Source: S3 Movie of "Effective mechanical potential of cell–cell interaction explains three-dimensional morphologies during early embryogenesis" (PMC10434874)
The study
The authors track nuclei in early mouse and C. elegans embryos in three dimensions. They fit a model that treats each cell as a particle to the tracks, to estimate the attractive and repulsive forces between pairs of cells.

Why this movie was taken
It is the live imaging and tracking data for the mouse 8-cell stage, before compaction; a companion movie covers the compaction stage. Embryos came from homozygous R26-H2B-EGFP male mice mated with ICR females and were cultured in KSOM medium at 37°C. No drug treatment is mentioned for this movie. Green is H2B-EGFP, a histone fusion that labels nuclei, imaged by confocal microscopy. Blue spheres are the nuclei detected by tracking. There is one panel, a 3D view inside a gridded box. Scale bar 15 µm. The printed clock runs from 0:00:00 to 0:00:59, but it may only count frames; the real interval is not given in the text available.

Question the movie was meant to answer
Where are the nuclei of an 8-cell embryo in three dimensions, and how, if at all, do their positions change over time?

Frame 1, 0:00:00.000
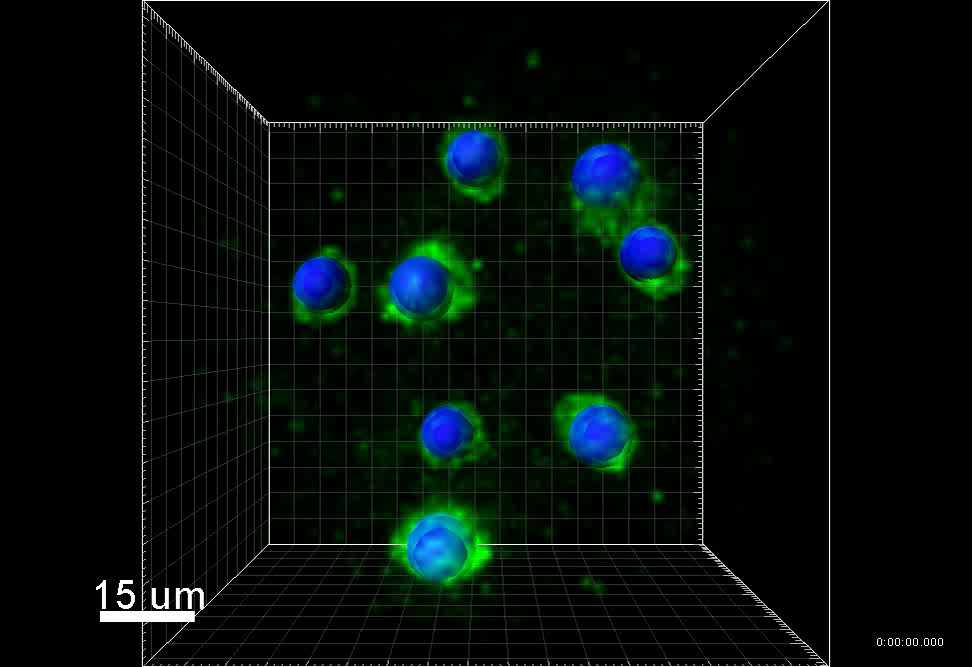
The embryo is at the 8-cell stage, before compaction: eight blastomeres, each with one nucleus, normally held together inside the zona pellucida. Only chromatin is labelled, by H2B-EGFP made from the paternal allele, so membranes, contacts and zona are unseen and each nucleus stands in for its cell. At this stage in other work, blastomeres are rounded and adhere modestly through E-cadherin, while cortical actomyosin tension keeps them from spreading on one another; later, tension rises at the outer, contact-free surface and compaction draws the cells together. The zona and the cells' own volume limit how far or near they can sit. The tracks will test how this balance shows in nuclear movement, though a nucleus can also shift within its own cytoplasm.

All eight nuclei are present and detected, well separated and spread in depth around a nucleus-free middle, as expected if every cell still reaches the embryo surface. The closest pair may only overlap along the line of view. Histone signal surrounds most detections as rounded patches, with no obvious metaphase plate or separating chromatid sets, so the cells are probably in interphase, although the spheres hide much of the chromatin. One detection sits off its diffuse H2B signal, so its position is less certain.

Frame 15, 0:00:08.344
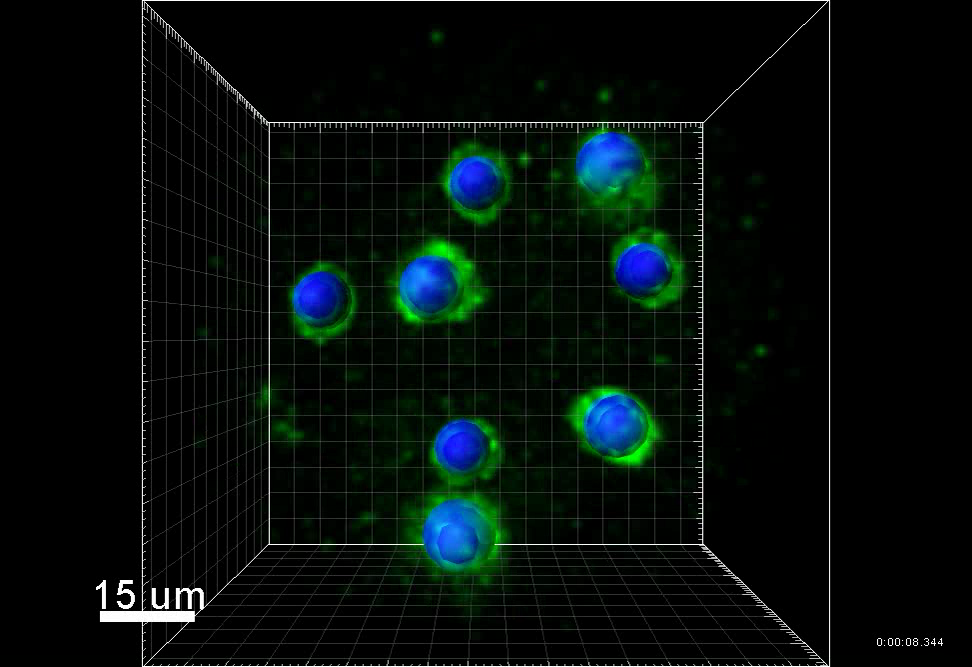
The eight blastomeres keep their overall arrangement while the embryo probably rolls slightly as a unit. The nuclei nearer the viewer mostly end higher or hold level, the top one after an initial dip, while the four deeper ones all shift downward. Opposite motion at the two depths is what tilting a nearly fixed cluster by about 6° would produce, perhaps because the embryo turns inside its zona or the whole embryo settles in the medium. It need not involve force between cells.

The upper right pair therefore opens up in this view while the two lowest nuclei appear to close in; both pairs span different depths, so neither change shows repulsion or attraction. The opening supports the earlier idea that the first pair overlapped only by projection. The turn is not fully rigid: the deep lower, upper-left and upper-right nuclei draw 4–6% closer to one another, though they lie at similar depth. That probably combines slight cell rearrangement, nuclear drift in cytoplasm and tracking error, which is likeliest for the top nucleus with its diffuse, offset H2B.

The near lower-right nucleus's H2B brightens clearly, either from histone accumulation or a changed view of its chromatin. All eight nuclei remain separate, with no visible division or general inward convergence.

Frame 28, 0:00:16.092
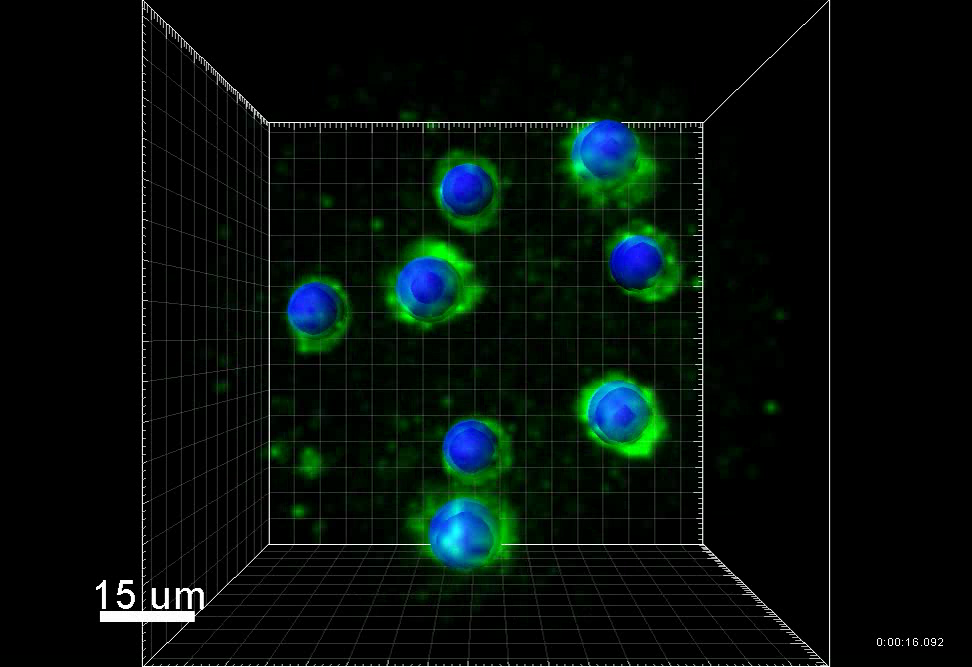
The blastomeres now turn together about an oblique axis, adding a counterclockwise turn to a continuing, weaker tilt. The right-hand nuclei rise, the far-left one sinks, the top one moves up and slightly left and the lowest two move right. Near and deep nuclei share this turn of about 2–4°, mostly in the second half, while the near set still rises slightly relative to the deep set, as in the earlier tilt. A shared turn favours whole-embryo rotation, probably inside the zona, and settling alone would not produce it.

The lowest pair keeps almost the same separation while moving together, so its earlier approach has not continued. The nucleus left of centre barely moves, as expected close to the rotation axis. The turn is not perfectly rigid: angles differ between nuclei, and the top one at upper right rises earlier than the rest. That could be tilt, local movement or tracking error, since its H2B signal is still diffuse and offset.

No division or general convergence is visible, so these movements do not yet show net attraction between the cells.

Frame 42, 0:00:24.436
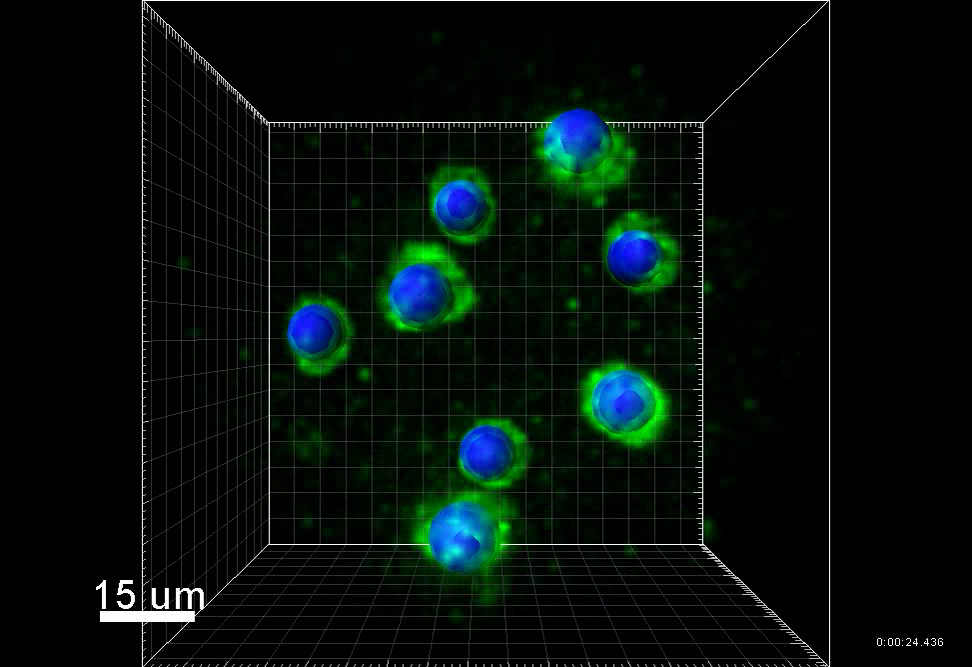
The embryo keeps turning almost as a rigid body, now about an oblique axis, so the blastomeres change orientation much more than spacing. Within both the near and the deep set, nuclei turn counterclockwise by about 5°: the far-left one sinks, the lower right one rises, the top one swings left. The deep set also shifts down and right relative to the near set, so tilt and turn now combine. Most of this comes in the second half, after a near pause. Such intermittent turning probably reflects a loosely held embryo rolling inside its zona or with it; the cause is unlabelled.

Most distances between nuclei at similar depth change by only 1–4%, which argues against a large rearrangement within this interval. The exception is the near right nucleus, which moves about 6% farther from the lowest one; these two differ somewhat in depth, so tilt may contribute. The lowest pair swings apart sideways, but it spans two depths, so tilt explains this. The top nucleus moves farthest, yet its detection still sits off its diffuse H2B. No division or compaction-like convergence is visible.

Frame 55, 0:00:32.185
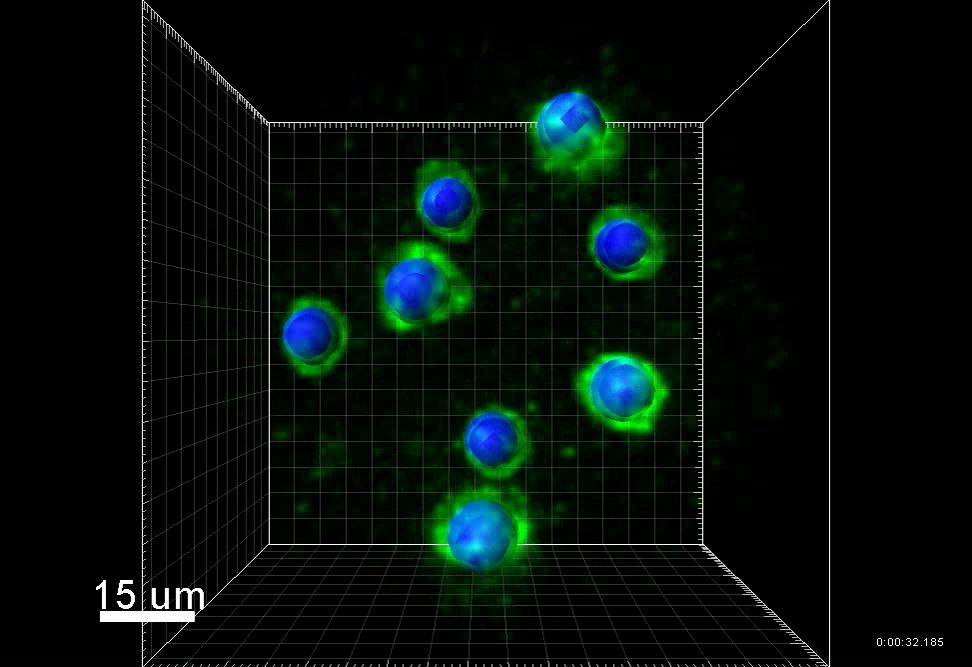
The embryo first rocks back slightly and then resumes its counterclockwise turn, while the eight blastomeres keep their arrangement. At the start, the far-left nucleus rises and the top one swings right, a clockwise return of about 2° that both depths share. The turn then reverses, and over the whole interval the near and deep sets each rotate about 3–4° counterclockwise. The deep set also shifts slightly left relative to the near set, opposite to its earlier sideways shift, so the tilt has partly swung back. Such rocking is probably passive motion of a loosely held embryo, with fluid or the zona moving it, more than a steady cell-driven spin.

The lowest pair moves closer to vertical alignment as the near nucleus swings beneath its deep neighbour. Since these nuclei lie at different depths, that is not attraction. Within the near set, distances change by up to 3–4% in both directions. Within the deep set all shorten, most between the lower and upper-right nuclei, by almost 5%. The deep cells may be drawing slightly closer, or their nuclei drifting, but there is no embryo-wide convergence. The top detection remains offset from its diffuse H2B, and no nucleus visibly enters division.

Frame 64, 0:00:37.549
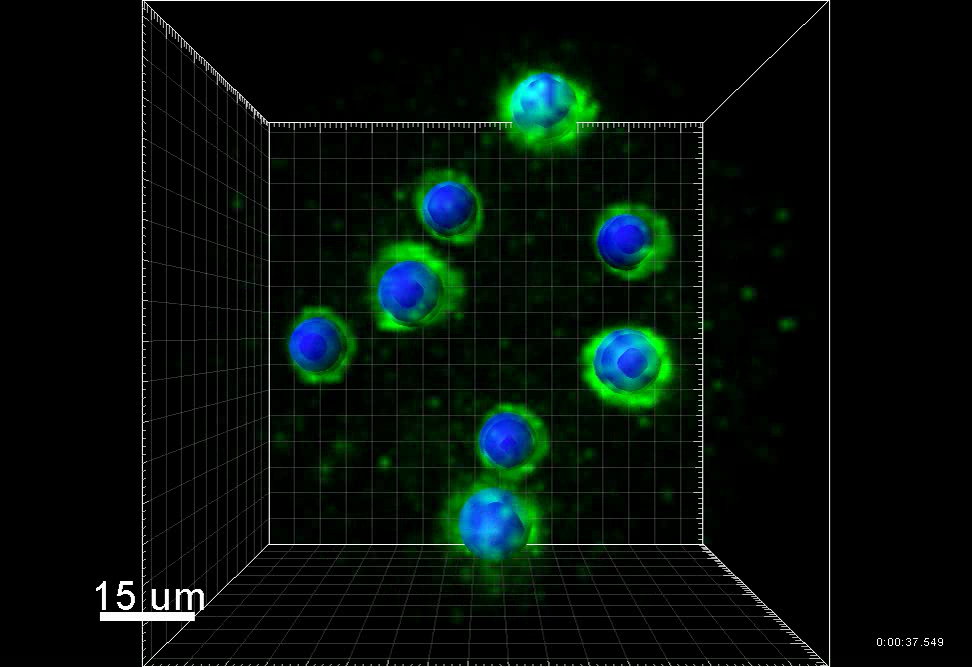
The embryo keeps turning counterclockwise and also tilts again, while its eight blastomeres hold their arrangement. The near nuclei rise relative to the deep ones, the direction of the first tilt, and the near set turns about 6° against about 3° for the deep set. This could be a slight twist between the two halves, but tilt acting on nuclei at unequal depths within each set would look similar. The motion again comes in bouts: the far-left nucleus sinks and the top one swings left, both partly reverse, then both resume. This repeats the earlier rocking and still fits a loosely held embryo better than a steady spin.

The near right nucleus rises about 4 µm, so the gap to its deep upper-right neighbour narrows by about one sixth in this view; the pair spans two depths, so tilt may account for it. Same-depth distances change by 3–4% at most, without a shared sign, so there is no net convergence. The top nucleus moves farthest, but its H2B now surrounds its detection more evenly, making its position more trustworthy; some of its apparent movement may therefore be the detection re-centring. No nucleus visibly divides.

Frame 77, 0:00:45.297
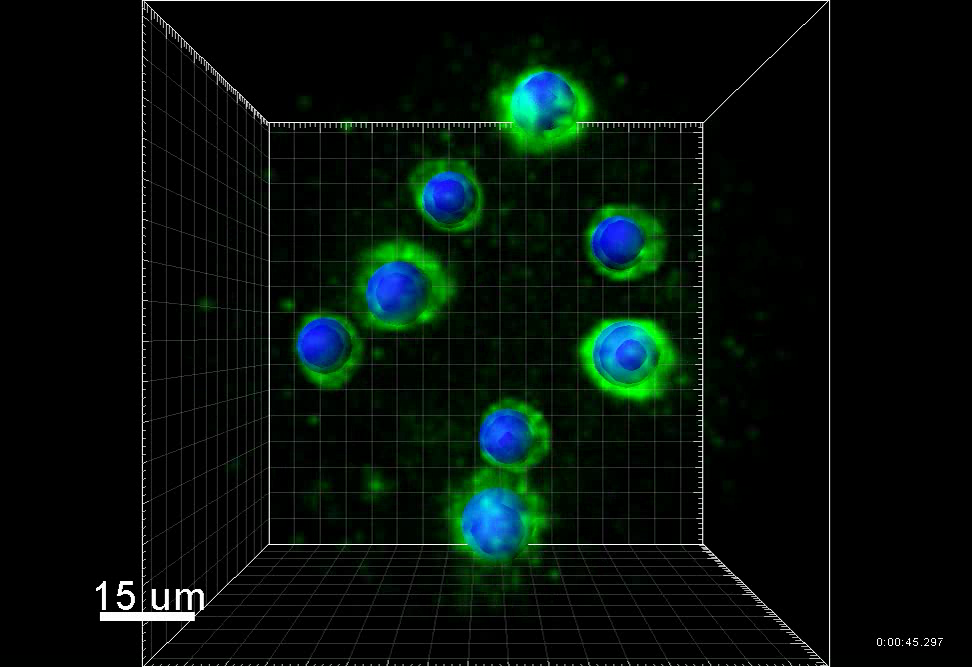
The embryo's counterclockwise turn largely stalls, so smaller movements of individual nuclei become easier to see. Early on, most nuclei dip and the far-left one sinks farthest. It then climbs back almost to its starting level, leaving little net turn. This reversal again fits passive rocking.

The clearest net change is on the left, where the near left-centre nucleus moves outward while the deeper far-left one moves inward, each by roughly 1–2 µm. Their H2B moves with them, so tracking error alone is unlikely. Tilt could bring this pair together in projection, but the deep upper-right nucleus moves left, opposite to its far-left counterpart, so a simple rigid tilt does not explain everything. Probably some blastomeres adjust slightly against neighbours, or their nuclei drift in cytoplasm; without membranes these cannot be separated.

Several deep-set distances shorten by about 4%, while most near-set distances hold or lengthen by up to 4%, so there is no embryo-wide convergence. No nucleus visibly divides.

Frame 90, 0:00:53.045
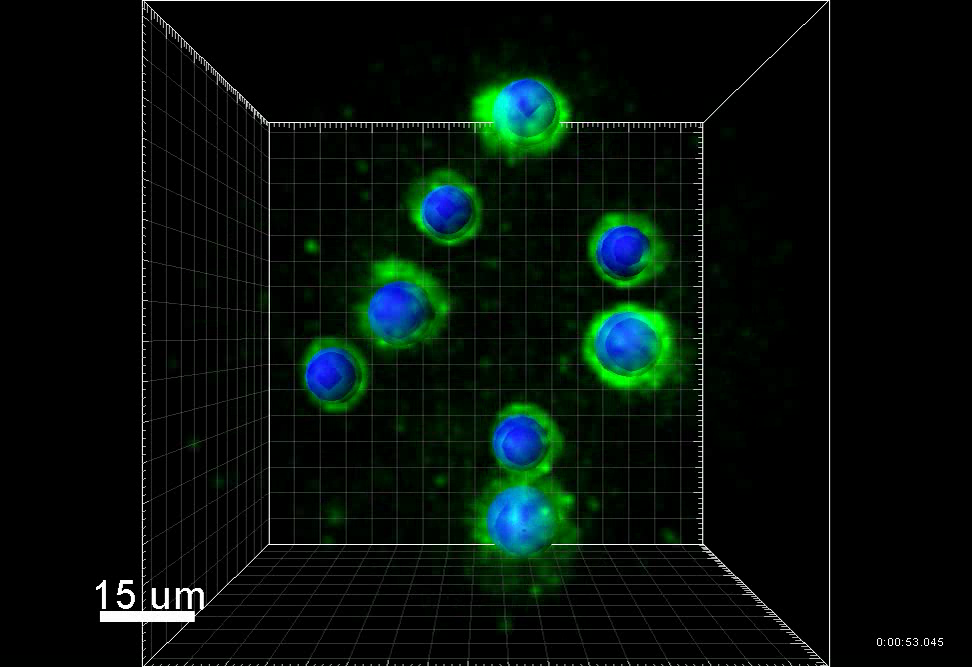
The embryo resumes its counterclockwise turn after the stall, with most of the turn in the last three recorded volumes. After a slight early dip, most nuclei show little net motion while the far-left one sinks unevenly. Then the far-left nucleus drops further, the top one swings left and the near right one rises, giving net turns of about 6° in the near set and 4° in the deep set. The deep set also shifts down relative to the near set, repeating the earlier tilt. Such stop-and-go motion still suggests passive rolling, probably in the zona.

The lowest nucleus behaves differently: it drifts right by roughly 3 µm before this late turn, then makes little net movement during it. A rigid turn cannot explain that timing, so its blastomere probably shifts locally, or the nucleus drifts within it.

Near-set distances mostly shorten by 2–4%. Deep-set distances split: those from the upper-left nucleus to the far-left and upper-right ones lengthen by 3–4%, while the lower and upper-right nuclei keep drawing closer, by about 3%. Much of this looks like fluctuation or tilt, but that last pair continues its earlier shortening and may be a real local approach. The top nucleus's H2B again extends beyond its detection on one side, and no nucleus visibly divides.

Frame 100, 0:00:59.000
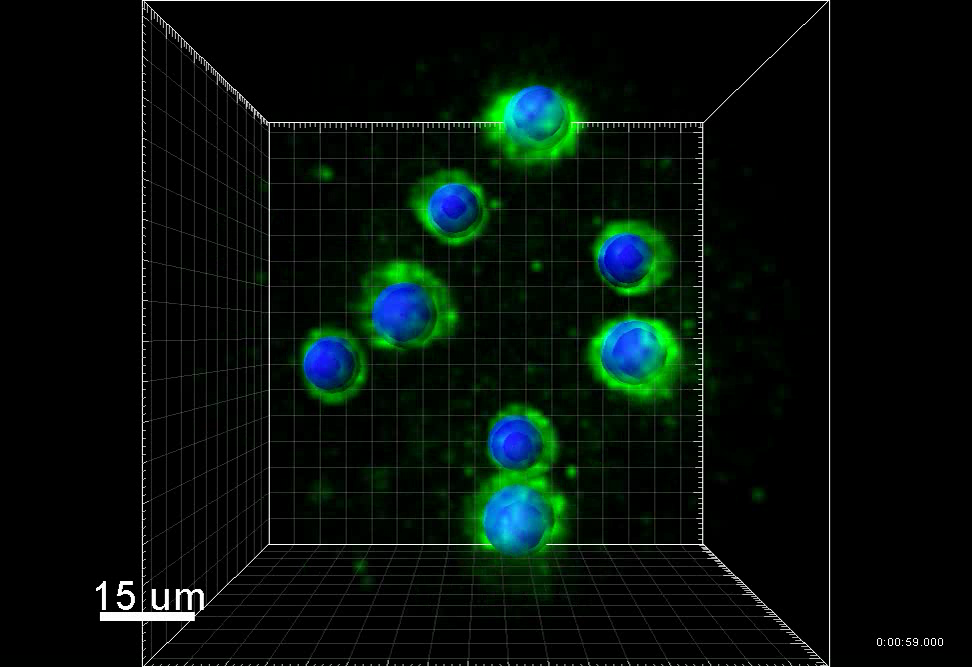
The embryo first carries its counterclockwise turn a little further, by about 2–3°, then swings back clockwise by about 5°, while the eight blastomeres hold their arrangement. During the first part the near left-centre nucleus dips, the lowest pair drifts right and the top one moves left. The return comes within two recorded volumes, past the midpoint: the far-left nucleus rises, the top one moves right and the lowest pair moves left, while the right pair ends lower. Both depths share a net clockwise turn of about 2–3°, undoing part of the previous turn. A reversal this sudden, relative to the recording interval, again points to passive rocking, probably inside the zona.

Same-depth distances change by less than 3%, with mixed signs but more shortening than lengthening. A rigid turn leaves cell spacing unchanged, so most of this motion says nothing about force between cells. The lowest nucleus now swings with its deep neighbour, so its earlier independent drift did not continue.

The movie ends with eight separate nuclei, no visible division and no sustained convergence of the whole cluster, consistent with a precompaction embryo.

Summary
The 8-cell embryo is a loose cluster in which adhesion holds the blastomeres together, cortical tension keeps them rounded, and the zona confines them; later, contractility at the outer surface pulls them together (PMC8096435). Only H2B is labelled here, so that framework comes from other work. Eight nuclei persist throughout, around a nucleus-free middle, with no visible division.

The embryo first tilts (0–8), with near and deep nuclei moving oppositely. It then turns counterclockwise in bouts with further tilting (8–38), nearly stalls (38–45), turns onward (45–55) and swings partly back (56–57). Lines joining near nuclei turn about 20–30° overall; those joining deep nuclei turn about 12–26°. The reversals suggest passive rocking, probably within the zona; early mouse embryos can make large rotations within about a minute (PMC11574361).

The embryo is not strictly rigid. The deep lower and upper-right nuclei close by about one fifth, shortening in every interval. Left-side nuclei shift relative to one another at 38–45, and the lowest nucleus drifts at 45–53. Six nuclei also brighten in H2B, while the left-centre and lowest ones do not.

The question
The movie answers this partly. Four nuclei lie nearer the viewer and four deeper, spread around a central gap; 0:00:00 and 0:00:59 show the same eight. Their positions change mainly by shared tilting and turning, seen across 0:00:00, 0:00:16, 0:00:32, 0:00:45 and 0:00:59. If all detection spheres have one true size, perspective gives rough depths, and a single rotation of about 24° about an oblique axis then explains most of the movement but leaves about 4 µm per nucleus. Some pairs approach and others separate; average spacing falls by only about 1–3%, so there is no clear general convergence.

The near right and deep upper-right nuclei come to half their starting separation in this view, and the top and deep upper-right ones to almost double. Tilt causes much of both, and how much is real depends on the depth scale. The clock advances by one per recorded volume, 60 in all, so the real interval and speed are unknown. Attractive or repulsive forces cannot be read from these frames; they need the three-dimensional tracks and the model.

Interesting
1. The deep lower and upper-right nuclei approach from 0 to 59, even when the turn stalls. They lie at similar depth, and estimated three-dimensional spacing falls by nearly one fifth too, so tilt alone is unlikely. Their cells may be moving closer, or nuclei drifting within them. Confidence is high for the projected change, moderate for real approach, low for cause. Test: measure three-dimensional distances after removing rotation, with a membrane label.

2. The near quartet turns more than the deep one, about 24° against 16–17°. A rigid rotation seen in perspective would turn both by about 20°, so the embryo may twist slightly, perhaps through weak adhesion between cell groups. Movement of the deep upper-right nucleus could contribute. Confidence is low. Test: fit separate rotations to each quartet, and compare zona-free or E-cadherin-blocked embryos.

3. H2B-EGFP nearly doubles in brightness around the top and near right nuclei, rises less in four others, and stays flat in two, with background unchanged. In this reporter family, paternally encoded histone accumulates through zygotic expression (PMC6590263), which probably contributes. The unevenness could reflect cell-cycle phase, depth or the detection's position: the top nucleus's H2B, offset at 0:00:00, becomes more even by 0:00:45. Confidence is moderate for the rise, low for cause. Test: measure total H2B per nucleus in raw volumes and follow cell-cycle timing.

